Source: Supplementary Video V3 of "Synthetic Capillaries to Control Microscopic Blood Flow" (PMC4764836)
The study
The authors use optical tweezers and light-cured hydrogel ("live cell lithography") to place living human cells one by one and build small capillary-like tubes inside a microfluidic device, then test how the tubes work.

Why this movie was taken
It is a trial use of the tubes as a simple model for a cancer cell inside a vessel. The capillary wall is built from human microvascular endothelial cells (hMVECs) partly encapsulated in hydrogel. The lumen is graded in cross-section (about 350 to 670 µm²), so that part is slightly smaller than a typical cancer cell. One MDA-MB-231 human breast cancer cell was put in with optical tweezers, and mixed endothelial and cancer cell medium (1:1) was flowed at the inlet at 0.5 µl/min. Single greyscale panel, apparently transmitted light on a confocal microscope; no fluorescent marker is stated. The frames have no labels, so the cancer cell is not marked. The matching figure gives one image every 10 min over 4 h; no clock or scale bar is printed.

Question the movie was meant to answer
What does a single cancer cell do over several hours inside the capillary, in position, shape and contact with neighbouring cells?

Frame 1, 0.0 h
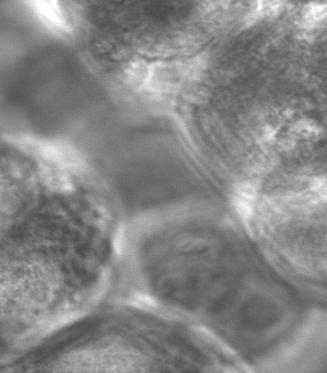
The hMVECs here serve as the wall of a capillary-sized vessel, held in place by hydrogel around part of each cell, with medium perfusing the lumen they enclose. In the body, endothelial cells flatten, seal to each other through junctions and line the lumen. A circulating tumour cell wider than such a vessel must deform to pass, and it can lodge, adhere or push between endothelial cells. MDA-MB-231 is a mesenchymal-like, highly motile and deformable breast cancer line, so the experiment asks whether one such cell stays put, squeezes along the narrowing lumen or engages the wall.

At the start, the presumed wall cells are large, rounded and densely granular, and they abut at bright, tight contacts, so they look more like packed spheres than a spread endothelium. Between them lies a smoother space, probably lumen, although clear hydrogel could look similar without a label. The best candidate for the cancer cell is the less granular body wedged between the lower wall cells, with a ring-like inclusion that could be a vacuole or the nucleus. It already fits the gap, with a broad blunt margin facing the open space and no obvious protrusion. Its identity is inferred, and a single frame cannot show whether it is adherent or simply confined.

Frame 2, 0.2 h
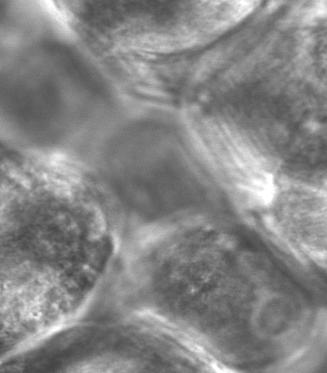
Over these ten minutes or so the cells keep the same neighbours: none has visibly moved along the passage, and the wedged candidate cell still fills the gap, with its ring-like inclusion intact. That persistence suggests a stable internal structure, and the cell's holding position under flow fits confinement or adhesion without separating the two.

The large cell bordering the passage shows its parallel striations more strongly: fine lines already ran along this margin at the start, and they now spread into a broad band ending at a bright contact. They could be membrane folds or cortical actin bundles under tension, as in other endothelial cells, but no actin label confirms this. Wall cells on different sides change outline in different directions while granules sharpen in several of them, so the plane of focus has probably shifted appreciably and the band need not be new tension.

The candidate cell now looks distinctly granular, which weakens my earlier reason for calling it the cancer cell. The smooth central region also has a more rounded outline, so it may be a cell rather than open lumen.

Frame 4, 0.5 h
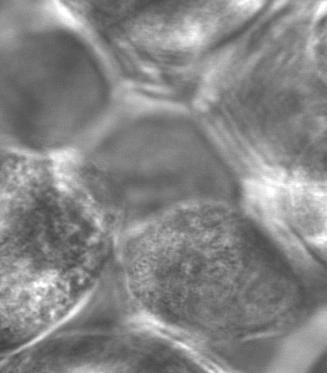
The wedged candidate cell is changing shape within its niche, pulling in at one end and advancing at the other while staying in contact with its neighbours. Its blunt front has moved a little into the smooth region and its side now nearly meets the large granular cell beside it, while its far end has drawn away from the wall cell below, leaving a clear gap. Its outline is rounder, and the granular cytoplasm fills it more evenly. Cortical actomyosin contraction, with local release of adhesion at the far end, could do this; so could flow pushing a loosely held cell. A focal change probably exaggerates the shift, and may explain why the ring-like inclusion has faded, so I would not call that a lost vacuole.

The smooth central region now has straight, sharp sides that follow its neighbours and still no granules, which swings the reading back towards lumen or clear gel, though an out-of-focus cell remains possible. The striated margin and its bright contact persist, consistent with a stable wall attachment.

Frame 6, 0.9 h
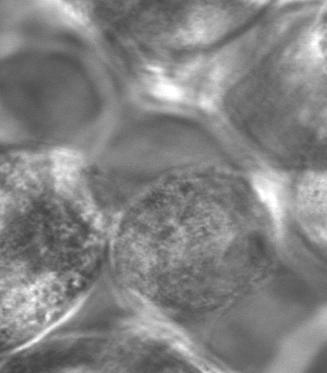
The candidate cell keeps advancing into the smooth space and rounding up, and its persistence across the interval makes real displacement likelier than a focal artefact. Its blunt front moves forward in steps of similar size, its far end pulls in, and the gap behind it widens, so the whole body is shifting. No leading protrusion is visible, so cortical contraction with rear release, or flow pushing a weakly held cell, fits better than lamellipodial crawling. A smoother oval with a dark spot near its rear side is probably the earlier ring-like inclusion, as vacuole or nucleus.

The smooth region shrinks as the cell enters, which argues for fluid or something soft rather than stiff gel, unless the two overlap in depth.

The striated margin first fades and then gives way to a smooth, sharp outline, and a clear band separates that wall cell from its neighbours. I earlier read this margin as a stable attachment; it may instead be loosening as the cell rounds, although focus could contribute. The granular cell beside the candidate looks unchanged, arguing against a uniform focal shift.

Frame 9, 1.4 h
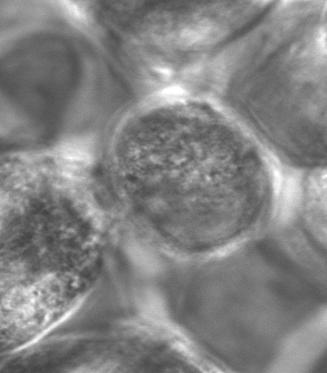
The candidate cell completes its move into the smooth space and rounds into a near-sphere pressed against the upper wall cells. It accelerates through the interval: its front advances in growing steps, then its rear pulls in sharply during the last one. A strand-like contact with the neighbouring granular cell, still visible midway, is largely lost by the end. Late adhesion release with cortical actomyosin contraction would fit, giving adhesion-poor, amoeboid-like movement; flow could also push the cell once it detached. Mitotic rounding is possible, but I see no chromosomes or spindle.

The smooth space is now fully occupied while the wall cells beside it barely move, strengthening the case for fluid lumen. A large bleb is less likely, since the cell's own rim stays distinct inside that space until it fills. Granules gather toward the front, leaving a smoother rear region, perhaps the nucleus.

The smooth rounded body beyond the granular neighbour also becomes wedge-shaped, so remodelling may not be limited to this cell.

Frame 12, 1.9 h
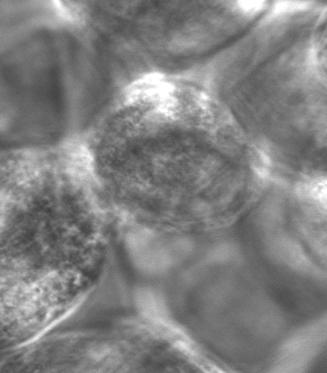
The candidate cell gives up its rounded shape and pushes a broad front into the corner between the upper wall cells. It first widens and flattens against its neighbours, then the front advances, fastest in the last ten minutes, while the rear pulls in. My last note said the move was complete; it was only a pause.

The room left behind it is not simply empty: pale, soft rounded lobes come into view there, beside the granular neighbour. They could belong to another cell at a different depth, or to material left by the retreating rear.

Granular material now fills the candidate's front, with a dark arc separating it from the deeper cell body, perhaps around the nucleus. The bright rim of the sphere has mostly gone, and the cell's side follows the straight edge of the upper wall cell. This suggests spreading and closer contact, though a focal change could also remove the rim. A broad, actin-driven or pressure-driven protrusion with rear contraction would fit, and the active reshaping makes passive pushing by flow alone less likely. The brief rounding ended without visible division, weakening the mitosis idea.

The smooth body beyond the granular neighbour narrows further although the candidate is still clearly separated from it. No gap clearly opens between the wall cells, so this is not evidence of invasion.

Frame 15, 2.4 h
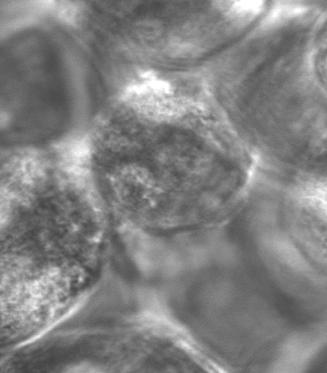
The candidate cell probes the corner between the upper wall cells and then gives ground, ending about where it began. Its front first pushes farther in, taking on the corner's angular shape as its rear tightens. Over the next ten minutes or so the front draws back, the rear bulges out again and a hazy gap opens ahead. By the end the cell has partly re-formed its granular front and kept a straight flank along the upper wall cell.

Such reversal suggests cycles of cortical pressure and contraction with weak frontal adhesion, and is hard to get from steady flow alone, though a focal change could exaggerate it. The spreading I inferred last time was therefore not a lasting hold.

The dark arc shifts less than the front, so the deeper body, perhaps the nucleus, may be staying behind while the cortex reshapes. A coarse granular cluster beside the granular neighbour could be vesicles or simply newly in focus. I see no opening through the wall.

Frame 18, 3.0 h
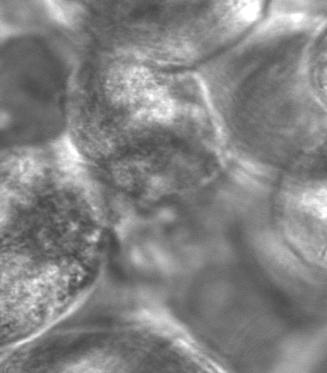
The candidate cell regains the ground it lost and now wedges itself into the cleft between the upper wall cell and the smooth rounded cell beside it. The front moves fastest in the first ten minutes or so, reaching the upper wall cell; the advance then slows and broadens sideways, until granular cytoplasm nearly abuts the rounded cell. The rear and its trailing shoulder draw in throughout, consistent with actomyosin contraction pushing cytoplasm forward.

This time the contact lasts: the straight flank sharpens into a continuous bright border, so the weak frontal adhesion I proposed earlier now looks less likely, although confinement alone could also hold the cell there. The upper wall cell's smooth curve becomes angular where they meet, suggesting that it yields, or that the two overlap in depth.

The pale lobes behind the rear stay in place through the whole interval while the candidate draws away from them, and become more distinct, with one small rounded body joining them just behind the rear at the end. Staying put for this long makes short-lived blebs of the candidate unlikely; a separate cell lying at another depth fits better, though retraction remnants remain possible. The candidate cell is exploiting an existing cleft; passage through the wall is not shown.

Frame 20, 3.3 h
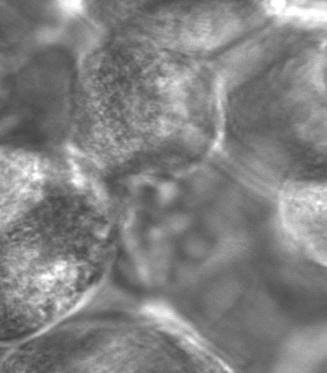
The candidate cell continues its advance mainly by drawing in its rear, packing its body more tightly among the upper wall cells. In the first half the rear pulls in and gains a sharp, bright-edged rim around a lens-shaped zone. That zone then flattens to a thin band as granular cytoplasm appears through the body and farther into the cleft. Rear cortical contraction driving cytoplasm forward fits this order. The flank facing the smooth rounded cell now lies against it; that cell's edge straightens along the contact but does not clearly give more ground, so the two meet without evident pushing.

The lobes behind the rear gain a continuous dark lower edge that curves away from the granular neighbour, and by the end they form a lobed body reaching down into the gap. A shared outline around them is what a separate cell would show, and fits poorly with loose blebs or retraction remnants, although its depth is unknown.

The bright border survives but changes from straight to bowed, so the contact holds while its shape adjusts. In the last step the whole field shifts sideways by about a twentieth of a cell diameter and several wall cells change texture, so a change of position and focus probably exaggerates the filling and the bowing. The wall shows no opening.

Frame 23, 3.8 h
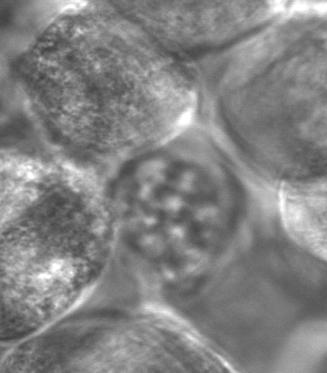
The candidate cell breaks out of its tight packing and pushes into the territory of the smooth rounded body beside it. Most of this happens in the first ten minutes or so: it rounds up with a sharp rim, and a clear band opens along its former bright contact with the wall cell on the opposite side. It then creeps on and turns angular, keeping one bright corner. That contact was therefore releasable, and the smooth body gives way or is covered, so it may have been soft or open space. The upper wall cell changes outline in the same step while the granular neighbour hardly moves, so a change of depth in that region may exaggerate the jump.

Behind it, the lobed patch rounds into a cell-sized body packed with knobs, its rim sharpest at the end. This looks like a second cell coming into clearer view. Its larger knobs keep their places across one ten-minute interval, then are replaced by a finer pattern as the rim sharpens. Blebs in MDA-MB-231 cells expand within about 30 s and retract in about 2 min [PMC9016622], so the lasting knobs are more likely vacuoles or other slow structures than ordinary blebs; a dying cell can also look this way. It could be the cancer cell, so my identification of the granular candidate, which resembles the wall cells, is now doubtful. Neither cell visibly crosses the wall.

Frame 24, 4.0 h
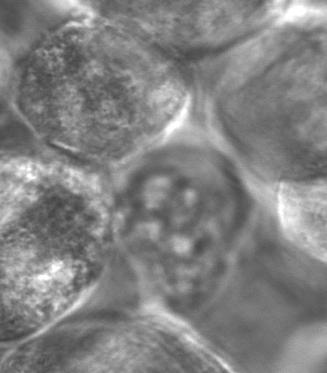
The knobby cell stays in place while the granular candidate relaxes from its angular shape into a rounder one. In the knobby cell, many small knobs give way to fewer, coarser ones, a smooth crescent widens on the side facing the upper wall cells, and its lower end reaches farther down as the body fills more of the gap. The coarse pattern resembles the one it showed twenty to thirty minutes ago, so this is a return rather than a steady coarsening. The upper wall cells shift partly back in the same step, so a different level of the same cell coming into focus explains it more simply than vacuoles fusing. The knobs sit inside a smooth outer margin, which favours vacuoles, or blebs on the face turned toward us, over knobs around the rim; viability remains untested.

The candidate's bright corner draws back slightly and lengthens into a curved edge, while a short, sharp seam appears against its granular neighbour, suggesting eased cortical tension and renewed contact, though the focal change could contribute.

Over four hours, cells here repeatedly change shape, shift and trade contacts, yet none visibly crosses the wall. Which one is the cancer cell remains unresolved, though the knobby cell stands out most from its neighbours.

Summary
The model confines cells between rounded, partly gel-held endothelial cells, so a cell inside can shift only by deforming, by using free space or by displacing neighbours. Most presumed wall cells kept their places for four hours, while one granular cell travelled about 1.4 times its own diameter without clearly changing size.

At 0 h it was wedged among the lower wall cells. By 0.9 h it had rounded, its rear had left a gap and its front had entered the smooth space, probably lumen. It moved fastest up to about 1.4 h, when it filled that space with half its travel done, then pressed a broad front against the upper wall cells by 1.9 h. After a brief retreat around 2.3 h, it packed into a cleft by 3.3 h, and by 3.8–4.0 h it occupied the place of a smooth body. Rear contraction and weak, releasable adhesion fit this best; flow may have contributed. Pale lobes lay in the vacated space from about 1.9 h, gained a common edge by 3.1 h and were a knobby, cell-sized body by 3.5 h. Focus shifts, largest in the first ten minutes and between about 3.1 and 3.5 h, exaggerate some of these changes.

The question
Partly. If the travelling granular cell is the cancer cell, it moved along the gaps between cells, alternated between rounded and angular shapes, and exchanged one set of neighbours for another; 0.0, 0.9, 1.9, 3.3 and 4.0 h show this. Its sustained movement suits MDA-MB-231, which in collagen gels can move as rounded amoeboid cells, occasionally rear-driven [PMC6853323], but its texture resembles the wall cells. If the knobby cell is the cancer cell, it probably lay behind the granular cell from about 1.9 h, and only its late behaviour is clear: it fills the vacated space and shows changing knobs (3.5–4.0 h). Without a marker, identity stays open, and no open channel crosses this view as in the study's flow movies, so even the lumen is inferred. Neither cell visibly crosses the wall, but a single plane cannot exclude crossing at another depth.

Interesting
1. The granular cell advances in bouts, with rear retraction, one reversal and no visible lamellipodium. This could mean contraction-driven, weakly adhesive migration. Moderately sure of the pattern, less of the cause. Test: label actin and myosin, inhibit ROCK or myosin II, and stop or reverse the flow.

2. The knobby cell seems to develop from pale lobes that stayed in place from about 1.9 h as the granular cell moved away, so it was probably already there at another depth. The hazy round outline below them is separate, since both are visible at once. Its larger knobs last at least ten minutes, much longer than blebs of MDA-MB-231 cells, which expand within about 30 s and retract in about 2 min [PMC9016622]; vacuoles are likelier, and dying is possible. Fairly sure of the early lobes, less sure they are this cell, unsure of the knobs. Test: z-stacks every 10–20 s, with membrane, vacuole and viability dyes.

3. The smooth body beside the cleft loses about two fifths of its visible width between 0.5 and 1.9 h, while the granular cell is still clear of it, and later loses its place to that cell. The early narrowing therefore needs no push from that cell; the body could be a soft cell withdrawing, fluid-filled space changing shape, or a change in depth. Low confidence. Test: label the two cell types differently, add a fluorescent tracer to the medium and image in three dimensions.

